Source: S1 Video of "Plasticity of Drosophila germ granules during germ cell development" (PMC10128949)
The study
The authors follow germ granules, membraneless RNA-protein assemblies, in the pole cells (germ cell progenitors) of Drosophila embryos, and ask how the granules and the mRNAs in them are regulated as these cells develop.

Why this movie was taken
To watch granules live in one representative pole cell during nuclear cycle 14. The embryo carries Oskar, a germ granule protein, tagged with sfGFP at its own gene; no other treatment is described. There is a single panel, shown in greyscale: bright signal is Osk-sfGFP. The tagged protein marks cytoplasmic germ granules and, according to the paper, is also found in nuclear puncta. Laser scanning confocal, 60x objective; only a 1 µm deep region of the cell is shown (a maximum projection in the matching figure), so objects may move in or out of view. One z-series per minute; the printed clock (minutes:seconds) runs from 00:00 to 19:00. Yellow arrows, where present, were added by the authors to point out granules. No scale bar is visible in the two frames checked.

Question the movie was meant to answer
How do individual germ granules in a pole cell behave over minutes during nuclear cycle 14?

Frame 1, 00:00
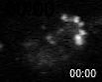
A pole cell, a germline progenitor set aside at the embryo's posterior, is carrying its inherited germ granules into nuclear cycle 14. From other work, Oskar's short isoform scaffolds these condensates with Vasa, Tudor and Aubergine. They concentrate maternal mRNAs such as *nanos*, *pgc* and *gcl*, with transcripts of each gene gathering in their own clusters, and help control where and when those mRNAs are translated or degraded. The pole cell keeps its own transcription largely silent at this stage, so it relies heavily on this maternal store. Following Osk-sfGFP each minute asks whether individual granules persist, move, fuse, divide or exchange material with the cytoplasm.

At the start, Oskar is already condensed, but unevenly: five or so bright granules form an arc on one side, some nearly touching, while puncta about half as bright lie apart from them, including a close pair. The puncta look only slightly smaller than a single bright granule, so they differ mainly in how much Oskar is in view. The arc probably follows the edge of the nucleus or the cell cortex, but neither is labelled. The close neighbours could be about to fuse, recently divided, or simply be packed together below the resolution limit. The dim puncta may be cytoplasmic granules partly outside the 1 µm slab or nuclear puncta; in fixed pole cells, small nuclear Oskar granules are about as large as cytoplasmic ones [PMC6191285]. The faint haze beyond them may be dispersed Oskar or background.

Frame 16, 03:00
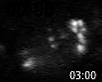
The large Oskar granules are shuffling past one another within minutes while staying crowded on the same side of the pole cell. The arc tightens into a column. Its upper granules close into an almost continuous bar at 01:00 but are separate bodies again by 02:00, while the large double body at the other end gives way to two spaced granules within the first minute. Contact therefore need not end in fusion, and separation may be unpacking rather than division, since identities are uncertain at one-minute sampling. In other work, germ granules show both liquid-like and gel-like properties, which could explain touching without rounding into one drop.

The small pair persists and drifts slightly apart, hardly mixing with the large granules, so it may occupy another compartment, possibly the nucleus. On the opposite side, Oskar signal sharpens from haze into a bright patch, more likely a granule entering the slab than new condensation; the earlier haze may partly have been out-of-focus granules.

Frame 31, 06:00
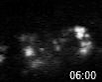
The large Oskar granules keep clustering and separating, with no clear sign that contact blends them into one drop. By 04:00 the upper ones look joined into a bent mass, yet at 05:00 they lie apart as at least three distinct bodies. By 06:00 they are packed into a bright, lobed cluster with a gap between it and the lower granules. A liquid drop would be expected to round up, so the lobes favour sticky or gel-like contact, although slow fusion or overlap in depth remains possible. Dynein moves germ granules along microtubules in forming pole cells; whether it does so here is unknown.

The small pair persists, turning slightly but keeping similar spacing, so its earlier drift apart was not the start of steady separation. It still stays apart from the large granules, which fits a separate compartment without proving it is nuclear.

Opposite, the earlier patch fades while a compact granule is bright by 06:00, more likely granules crossing the slab than Oskar dissolving and recondensing.

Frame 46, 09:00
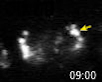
Two large Oskar granules now appear to merge, the best fusion candidate so far. The bodies marked by the authors at 07:00 abut as a lobed, elongated mass by 08:00, still with a dim seam, and by 09:00 a single arrow marks one compact, slightly oval body with no visible seam. Oskar signal in this neighbourhood falls by only about a tenth from 07:00 to 09:00, so losing one granule from the slab is a less likely explanation. This tempers my earlier emphasis on gel-like contact: the granules may touch repeatedly before some coalesce and relax slowly, as a viscous condensate would. Two cautions remain. The merged body is near the display's brightness ceiling, which could hide a seam, and granules sat almost as close here at 06:00 without staying joined. Smaller granules beside it stay distinct. If it is fusion, the RNA clusters inside could still remain separate.

On the opposite side, granules brighten and line up into a column, probably through movement into the slab and packing. The two arcs now flank a dim centre holding the small puncta, which fits granules around a nucleus with nuclear puncta inside, although no nuclear marker confirms it. The central pair turns and spreads slightly without clearly fading, and a third faint punctum stays with it in the triangle held since the start. Such shared motion suggests one compartment, possibly the nucleus.

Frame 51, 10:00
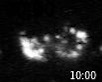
The pole cell's Oskar granules rearrange on both sides at once within a single minute. On one side, the near-straight column becomes a thick, bright crescent curving inward. On the other, granules and hazy patches now curve around a dim area. New assembly would have to be very fast to add this much granule material, so the pole cell or its contents more likely shifted or tilted, bringing other granules into the 1 µm slab. The crescent's uneven inner edge suggests packed granules rather than one fused drop.

The fusion candidate probably persists: one large, bright body remains, now farther outward and broader, while a smaller neighbour stands clearly apart. That modestly supports coalescence, but its blocky outline leaves close packing possible, and the jump makes its identity less certain.

Between the two groups, compact puncta are brighter than the faint pair at 09:00. They may be nuclear puncta or cytoplasmic granules in a new plane, so my picture of two arcs around one nucleus is less secure.

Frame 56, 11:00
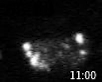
The thick Oskar crescent resolves into separate granules within a minute, which supports packing or overlap at 10:00 rather than fusion into one drop. A round granule now sits at one end, followed by a smaller one almost touching it and a larger lobed body with a faint, broken tail. Much of the crescent's signal is gone, as are the hazy patches opposite and the bright central puncta. Losing all three together points to another shift of the pole cell or its contents through the slab, rather than granules dissolving in step.

The fusion candidate probably persists as a compact oval body, now two minutes after the apparent merger, modestly strengthening the case for coalescence. Its small neighbour is no longer distinct; it may have left the slab or joined the large body, and no contact was caught.

Faint signal fills the space between the two groups, possibly dispersed Oskar in nucleus or cytoplasm, or out-of-focus granules. The brief central puncta leave their nuclear identity unresolved.

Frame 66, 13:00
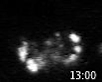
The pole cell's granules are regrouping into two arcs around a dimmer interior. Opposite the fusion candidate, the Oskar chain regroups by 12:00 into a blocky cluster and a curved body, then by 13:00 into a lobed column almost touching a bright double-lobed mass. Contacts are again being exchanged without rounding into one drop, though movement during the scan may exaggerate the ragged outlines.

The fusion candidate probably remains one body four minutes after the apparent merger. It stretches at 12:00 and is a shorter, tilted oval by 13:00. That fits a deformable, viscous condensate, but a neighbour briefly overlapping it would look similar. The granule beside it brightens while staying separate, and a third extends the arc as a curved streak, more likely by moving into the slab than by new assembly.

Three faint puncta keep a similar arrangement from 12:00 to 13:00, away from the large granules. This partly restores the picture of nuclear puncta within a perinuclear ring, though the outermost could be cytoplasmic.

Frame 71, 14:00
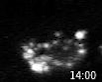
The pole cell's Oskar granules now nearly encircle the dim interior, as a row of small puncta joins the two large groups along the previously sparse side. So many appearing within a minute fits another shift through the slab better than new assembly, and the closed outline strengthens the idea of granules around a nucleus. The three faint puncta of 13:00 can probably still be matched, but one is brighter and now lies in this row, so it may be cytoplasmic; the faint spot farther inside remains the better nuclear candidate.

The fusion candidate changes from a tilted oval to a nearly round body with a faint shoulder, five minutes after the apparent merger. That fits slow, surface-tension-driven relaxation, although an oval turned end-on, or saturated signal, could look equally round. Its neighbour is smaller and flatter, and the third granule's streak gives way to a dim spot. Opposite, the large masses stay lobed, so packing without rounding persists there.

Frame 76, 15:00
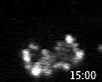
The pole cell's Oskar ring reopens and changes shape within a minute, so the near-complete outline at 14:00 was only a passing view. Most of the row of small puncta is gone, a hazy ridge now reaches inward, and signal strengthens along the side opposite the lost row. Simultaneous losses and gains again favour movement through the slab. The ridge divides the dim interior into two pockets, so a single nucleus ringed by granules fits less neatly, unless out-of-focus granules lie over it.

The fusion candidate probably shifts inward as one body, six minutes after the apparent merger, but this match is insecure. The body jumps farther than its own width, about twice any earlier step, and loses roughly a quarter of its bright signal, while the granule beside it hardly moves. It is slightly elongated again with a shoulder. This weakens my reading of steady relaxation at 14:00; turning, deformation, a touching neighbour or replacement by another granule could explain the change. The granule beside it is larger and brighter, with faint bodies bridging the two without merging. Opposite, one lobed mass becomes more compact while an elongated pair stays double. The inner nuclear candidate can no longer be matched confidently.

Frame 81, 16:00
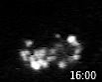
The pole cell's Oskar granules crowd together on the side opposite the fusion candidate. The compact mass there becomes a broad, two-lobed body, and the hazy ridge brightens into a lumpy mesh that fills one of the two dim pockets. The elongated pair beside it dims and loses its double outline. Gains and losses so close together within a minute fit granules moving through the slab and packing, more than new assembly or fusion; the visible lobes and small gaps also argue against one blended drop.

The fusion candidate is probably still one body seven minutes after the apparent merger. It is rounder, with a dimmer tail toward its neighbours, so 15:00's elongation may have been a touching granule rather than failed relaxation. The large neighbour fades while the bridging bodies sharpen, leaving a beaded arc.

That arc still borders the remaining dim pocket. If a nucleus lies in this plane, it is more likely there than spanning both groups, as I suggested earlier.

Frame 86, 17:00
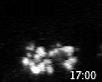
Granules on both sides of the pole cell shift in the same direction, those on the fusion candidate's side roughly twice as far and also inward, so the whole group narrows by about an eighth. The bright body, the beaded arc and probably the small outlying punctum share the larger shift, while the opposite mass moves less. That fits a movement or tilt of the whole cell with some local rearrangement, better than independent wandering of granules.

The fusion candidate can no longer be followed with confidence. The compact round body of 16:00 gives way to a dimmer wedge drawn out toward two beads, at nearly the same offset from the outlying punctum. It could be the same condensate stretched or touching neighbours, or other granules replacing it in the slab. The apparent merger could therefore be followed for seven minutes at most, and permanent coalescence is unproven.

Opposite, the hazy mesh resolves into separate bright granules, again supporting packing and focus over fusion. The beads and wedge now edge the dim pocket more completely, modestly favouring a nucleus there; the outlying punctum lies beyond that edge, so is more likely cytoplasmic.

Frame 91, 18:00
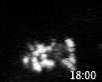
The pole cell's Oskar granules pull apart into two groups, ending the bridge of 17:00. The beads no longer reach the wedge. One probably now abuts the opposite mass, where a new shoulder appears, while the wedge gives way to an upright, banded body farther outward with a smaller granule beneath. Opposite shifts at the two ends fit local rearrangement or a turn of the cell's contents better than uniform drift. The granule contacts therefore again look reversible, although slab movement could replace some granules. The fusion candidate stays unidentifiable, since the upright body could be the wedge turned or another granule; its banding, probably from motion during the scan, is not evidence of division.

Opposite, two dim bodies give way to a bright, lobed mass, probably through packing and focus, while the outermost granule hardly moves.

The dim pocket widens and loses its beaded edge, weakening 17:00's nearly enclosed nuclear outline. Faint haze inside could be dispersed Oskar or out-of-focus granules.

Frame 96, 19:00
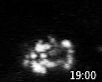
The pole cell's Oskar granules close around the dim pocket again, restoring the outline lost at 18:00, and the group is slightly narrower. Beside the pocket, the ragged mass beyond the upright body gives way to a curved chain of small beads, and a faint strand from its lower end reaches toward the opposite mass. This again modestly favours granules around a nucleus there. The faint patch inside could be a nuclear punctum, dispersed Oskar or out-of-focus granules.

The upright, banded body is now compact and nearly round, supporting scan motion rather than division as the cause of its banding. It could be the fusion candidate, but continuity is lost.

Opposite, a round granule now stands clear of the packed masses, another apparently reversible contact, while its inner neighbour stays put and separate. The outermost granule dims, probably leaving the slab.

Over 19 minutes, Oskar stays condensed while granules move, touch and separate; one probable merger could be followed for up to seven minutes, and neither lasting fusion nor division is proven.

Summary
Germ granules are Oskar-scaffolded condensates that, from other work, hold maternal mRNAs such as *nanos* and *pgc* for the germline; the nuclear Oskar granules of pole cells lack these mRNAs [PMC6191285]. In this nuclear cycle 14 pole cell, Oskar stayed condensed for all 19 minutes while the granules constantly rearranged. At 00:00 about five bright granules formed an arc beside dimmer puncta. From 01:00 to 06:00 they crowded, touched and separated, while a central pair and a third faint punctum kept a loose triangle until 09:00. Between 07:00 and 09:00 two arrowed bodies appeared to become one compact granule, which could be followed with decreasing certainty to 16:00, least securely at 15:00, and was lost at 17:00. From 09:00 granules became prominent on the opposite side too, and from 13:00 to 19:00 they repeatedly bordered a dim interior, probably nuclear. The granule group drifted across the field and, from 14:00 to 19:00, narrowed by about a quarter. Abrupt, simultaneous gains and losses at 10:00, 11:00, 14:00 and 15:00 point to movement through the 1 µm slab more than rapid assembly or dissolution. The granules probably behave as viscous or partly gel-like bodies, but shape alone cannot prove this.

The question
The movie answers partly. Granules as a population persist, moving and exchanging neighbours within a minute. Many contacts look reversible: the upper granules join at 01:00 and 04:00 but are separate at 02:00 and 05:00, and the 10:00 crescent resolves into separate bodies at 11:00. The best evidence for fusion is the arrowed pair at 07:00, abutting at 08:00 and appearing as one body at 09:00 with little change in local Oskar signal, still compact at 13:00 and probably at 16:00. Earlier work had not seen these granules fuse [PMC6191285], but in a companion movie of this study arrowed granules with photoconverted and unconverted Oskar come to share both signals where they meet. So granules can probably fuse, but most contacts seen did not end in a rounded drop. No division or dissolution was shown convincingly. One-minute sampling, thin depth, near-saturated signal and uncertain identity prevent a clear answer for individual granules.

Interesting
1. Bright Oskar material covers about three times more of the slab at 16:00 and 19:00 than at 00:00. Almost all the rise is opposite the fusion candidate, whose own side ends near its starting level, and the peak at 10:00 falls by about 40% within a minute. Drift or tilt through the slab is therefore more likely than growth. Confidence in real growth is low. Whole-cell volumes, with total and granule-bound Oskar measured over time, would test it.

2. Large granules pack into lobed clusters that persist without blending (13:00, 16:00, 19:00), while one pair seems to merge. Granules may differ in viscosity, surface composition or RNA content. About 44% of Oskar in cytoplasmic granules exchanges with its surroundings with a half-time near 10 s [PMC6191285], so shared colour after photoconversion need not mean fusion. Confidence is moderate for the lobed packing, low for the cause. Faster volumetric imaging, half-granule photobleaching and photoconversion, compared with separate neighbours, would distinguish mixing by contact from exchange, and single-molecule FISH would show whether RNA clusters stay distinct.

3. Granules border the dim interior, with heavier crowding on one side by 16:00 and 19:00. They could be tethered to the nuclear envelope or gathered by microtubules. Confidence is moderate for the border, low for tethering. Lamin and microtubule labels, then acute dynein inhibition or microtubule depolymerization, would test this.

